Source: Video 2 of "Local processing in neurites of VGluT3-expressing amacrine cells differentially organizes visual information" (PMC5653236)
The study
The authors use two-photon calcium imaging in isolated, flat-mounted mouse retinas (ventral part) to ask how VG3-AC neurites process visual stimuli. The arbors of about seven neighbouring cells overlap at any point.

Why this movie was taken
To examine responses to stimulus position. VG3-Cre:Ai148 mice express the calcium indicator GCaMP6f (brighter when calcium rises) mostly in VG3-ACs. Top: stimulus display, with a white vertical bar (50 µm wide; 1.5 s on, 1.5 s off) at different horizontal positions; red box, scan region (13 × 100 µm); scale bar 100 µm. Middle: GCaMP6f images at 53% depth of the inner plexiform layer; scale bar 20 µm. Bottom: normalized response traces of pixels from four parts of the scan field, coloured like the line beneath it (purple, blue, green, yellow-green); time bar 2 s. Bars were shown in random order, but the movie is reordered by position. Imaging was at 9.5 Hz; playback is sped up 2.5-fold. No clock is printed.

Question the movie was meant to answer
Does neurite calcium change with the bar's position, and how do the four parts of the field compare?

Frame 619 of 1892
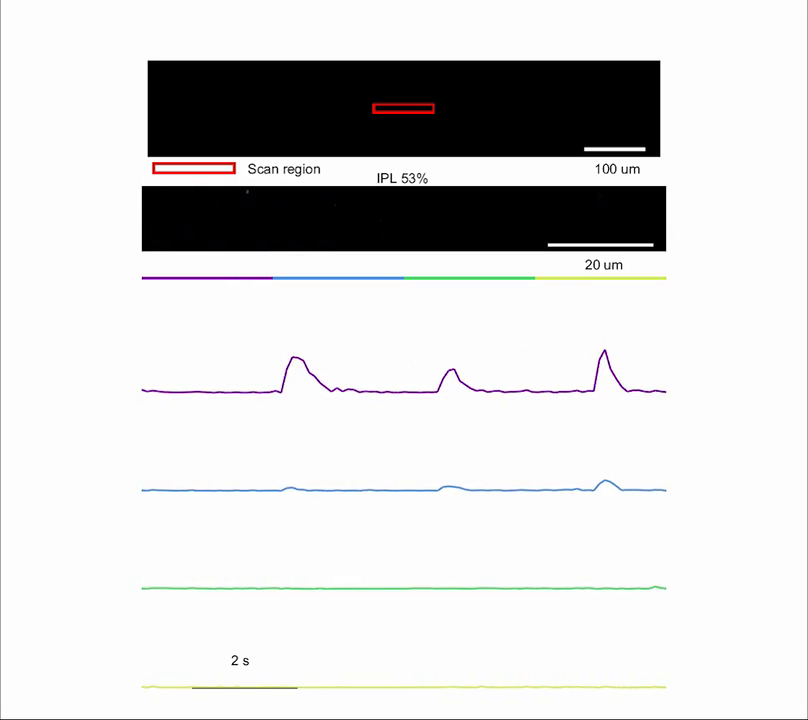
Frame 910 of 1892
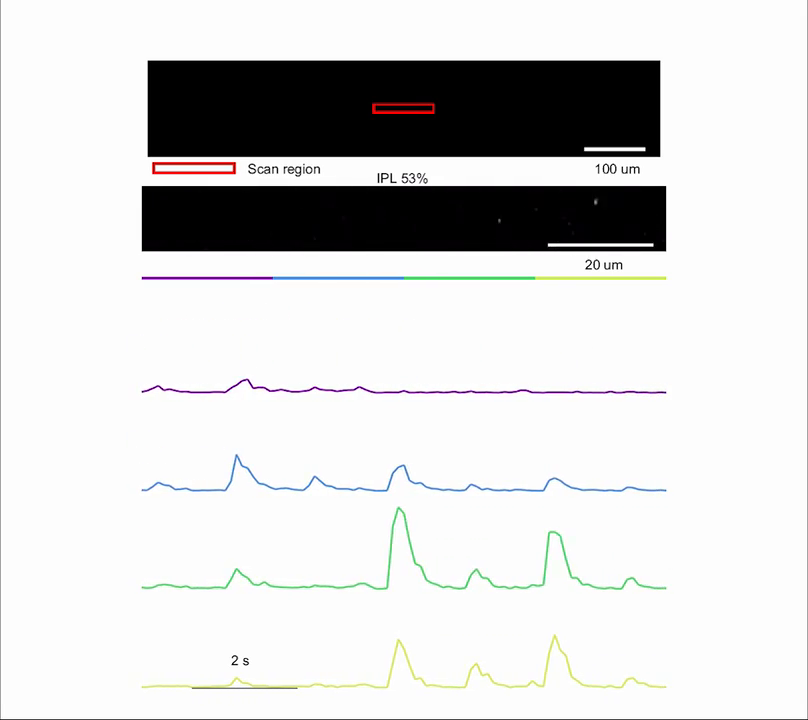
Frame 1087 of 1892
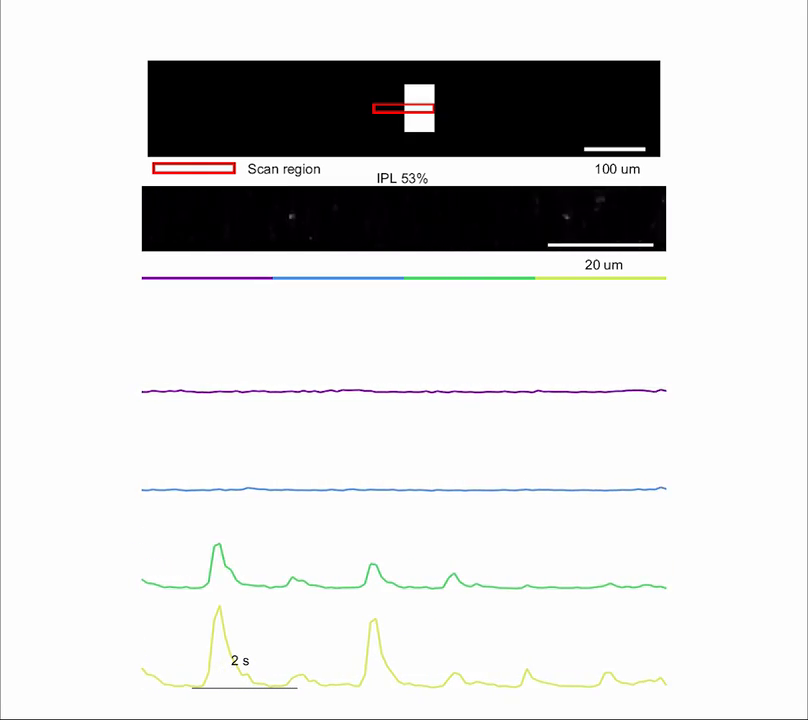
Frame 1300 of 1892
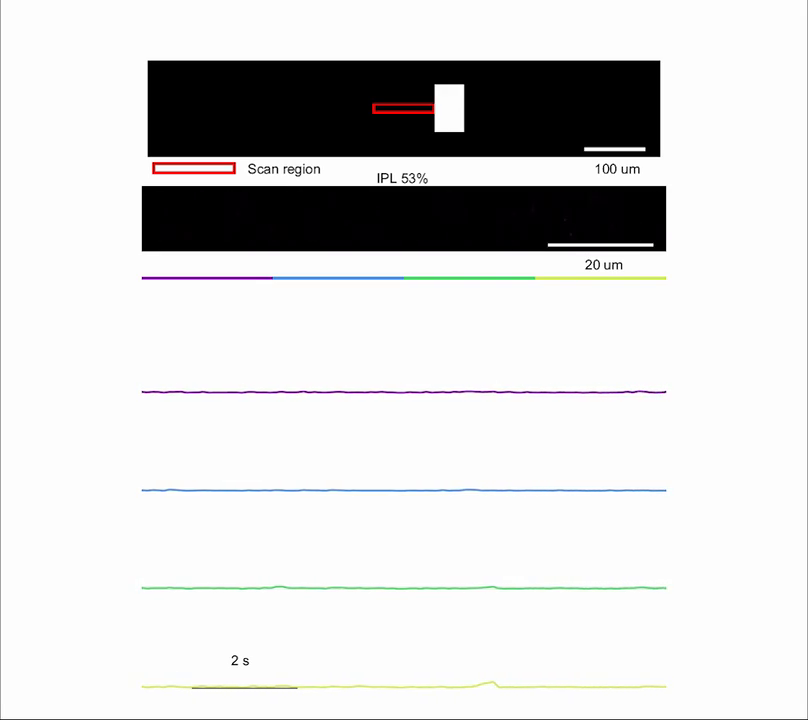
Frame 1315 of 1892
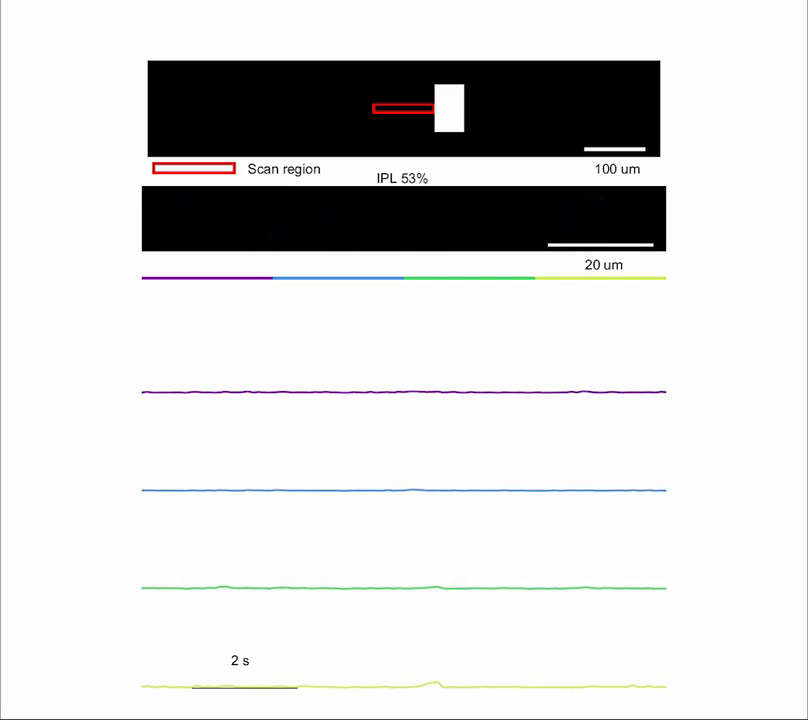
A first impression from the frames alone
One cycle evokes a slow, multi-step calcium rise that reaches even the far purple neurites. Seen: when yellow-green gives its best response at this position, the purple and blue traces rise together as low, plateau-like bumps. Green shows two humps and yellow-green climbs in steps (traces in frames 1127, 1164 and 1202). Frame 1127 shows scattered active points through blue and at least one bright purple varicosity, 50 µm or more from the main response. Most other responses are fast and confined to one to three neighbouring stretches. Earlier notes mention only small green rises here. Inference: the plexus may sometimes couple over longer distances, through wider bipolar release, release from inhibition, or depolarization that invades whole arbors. Brief axial tissue movement or out-of-focus light could mimic this, although distinct bright points argue against pure haze.

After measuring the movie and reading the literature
"Slow" retinal response is probably two events
In one of 51 stimulus cycles, a weak calcium rise that began too early to be caused by the bar ran into a normally timed response, so that together they looked like one slow, far-reaching response.

VG3 amacrine neurites normally answer a bar locally and quickly. The first reader singled out one cycle in which yellow-green climbed in steps, green had two humps, and even purple and blue rose. These trace shapes are real, in one of 51 cycles: yellow-green steps of about 17 and 46 px, green humps of 10 and 12 px, a purple plateau up to 5.6 px and a blue bump of 3.4 px.

The reading as one slow evoked response does not hold. Against a fitted 3-s clock, 33 of 33 trace responses in earlier cycles first rise 0.19 to 0.32 s after onset. Here the first rise is at -0.11 s, with a possible clock error of only 0.05 s, while the second step is on time. A rise this early in all four traces is found in this cycle only, 1 of 51. The likeliest account is a weak early rise that ran into an ordinary response.

What the early rise is remains untested. Its image, frame 1125, is unlike the bar-on pattern: 0 of 7 bright ON frames look like it, and 9 of 10 bar-off frames do. But 7 of 9 quiet frames also lean that way, so an OFF-pathway origin is only suggested. Spontaneous activity is plausible: Video 1 has one event before any stimulus, Video 3 has none. Because trials were reordered, a splice may contribute; jumps near trial boundaries are slightly raised in yellow-green.

The far part is less striking than described. No purple pixel is bright, and the far light is largely diffuse with modest spots, so haze or compression could account for some of it. Nor is the reach special: four other cycles raise all four traces together by more, and yellow-green answers a bar about 87 um away in three of three repeats. Lateral motion is rejected; a brief axial shift cannot be tested here.

The paper's text, as searched, does not discuss such events. Fig. 3B, the only figure of this experiment, seems to plot the first repeat, with a faint late band before the next bar, and not this cycle (inference). The nearest paper opened, PMC10997783, gives VG3 signals a length constant near 16 um, which argues against passive spread over 50 um.

What remains is one unexplained, weak, early rise in one cycle. It is of low interest unless unshuffled raw recordings show that such events recur.

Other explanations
1. Splice from trial reordering (about 20% as contributor to the early step). For: green and yellow-green jump within one sample at the boundary; in active cycles yellow-green jumps average 0.79 px at time zero against 0.43 at 2.84 s and 0.78 at 2.95 s, so slightly raised near the boundary. Against: the rise starts before the boundary and purple rises after it; quiet cycles show no step. If trials were shuffled singly, the early part may belong to another trial, still not evoked by this bar.

2. Diffuse light (haze, brief axial change, compression) for the far purple and blue part (about 25%). For: median rank 1, brightest pixel rank only 17-28 of 236, vertical streaks in 1125. Against: 99th percentile also rises (rank 2-4). It would not by itself explain the early step of the driven stretch, where named branches light up.

3. Ordinary receptive-field tail for the far amplitude: purple is about 60 um from bar centre; yellow-green gave 4.8-8.3 px in 3 of 3 repeats to a bar about 87 um away. Does not explain the timing.

4. Long-range coupling or arbor-wide spread evoked by the bar (about 5%). Against: too early. For: purple stays up to 0.53 s, so a small evoked part is not excluded.

5. Lateral motion (about 2%): zero shift. Axial movement during this frame is not testable without the transmitted-light channel; the authors rejected z-shifted series.

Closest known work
Nearest: PMC10997783 (opened). VG3 calcium imaging with the same bar stimulus plus EM; functional length constant 10-19 um (16 um adopted), probably set by inhibitory shunting; 354 um without inhibition in the model. Same: local signalling, which argues against passive spread over 50 um. Differs: no single-trial pre-onset or field-wide event in the passages read.

PMC5653236 (opened, source): same data; topographic map, no such event discussed.

PMC4467229 (opened): VG3 patch recordings; OFF responses exceed ON. Passages found do not treat spontaneous calcium events.

PMC10901804 (opened): starburst dendrites combine a stimulus-driven global depolarization with local calcium. Similar global-plus-local idea; different cell, evoked, and not seen here.

PMC4155782 (abstract only): synchronous spontaneous activity in degenerated retina.

Left as new: only one unexplained early, weak, wide rise in one cycle.

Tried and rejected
Lateral motion: zero shift. First latencies, timed from displayed bar frames, were jittered by up to 0.33 s and replaced by a periodic onset fit, whose error was then bounded. First OFF template included neighbouring cycles; rebuilt, then scored leaving out whole cycles with dim and quiet controls, which weakened the OFF reading. Far-quarter ON/OFF matching: too weak. Splice test: not decisive. Video 3 extraction failed at first and was repeated. The claim that far spots argue against haze was dropped after a check.

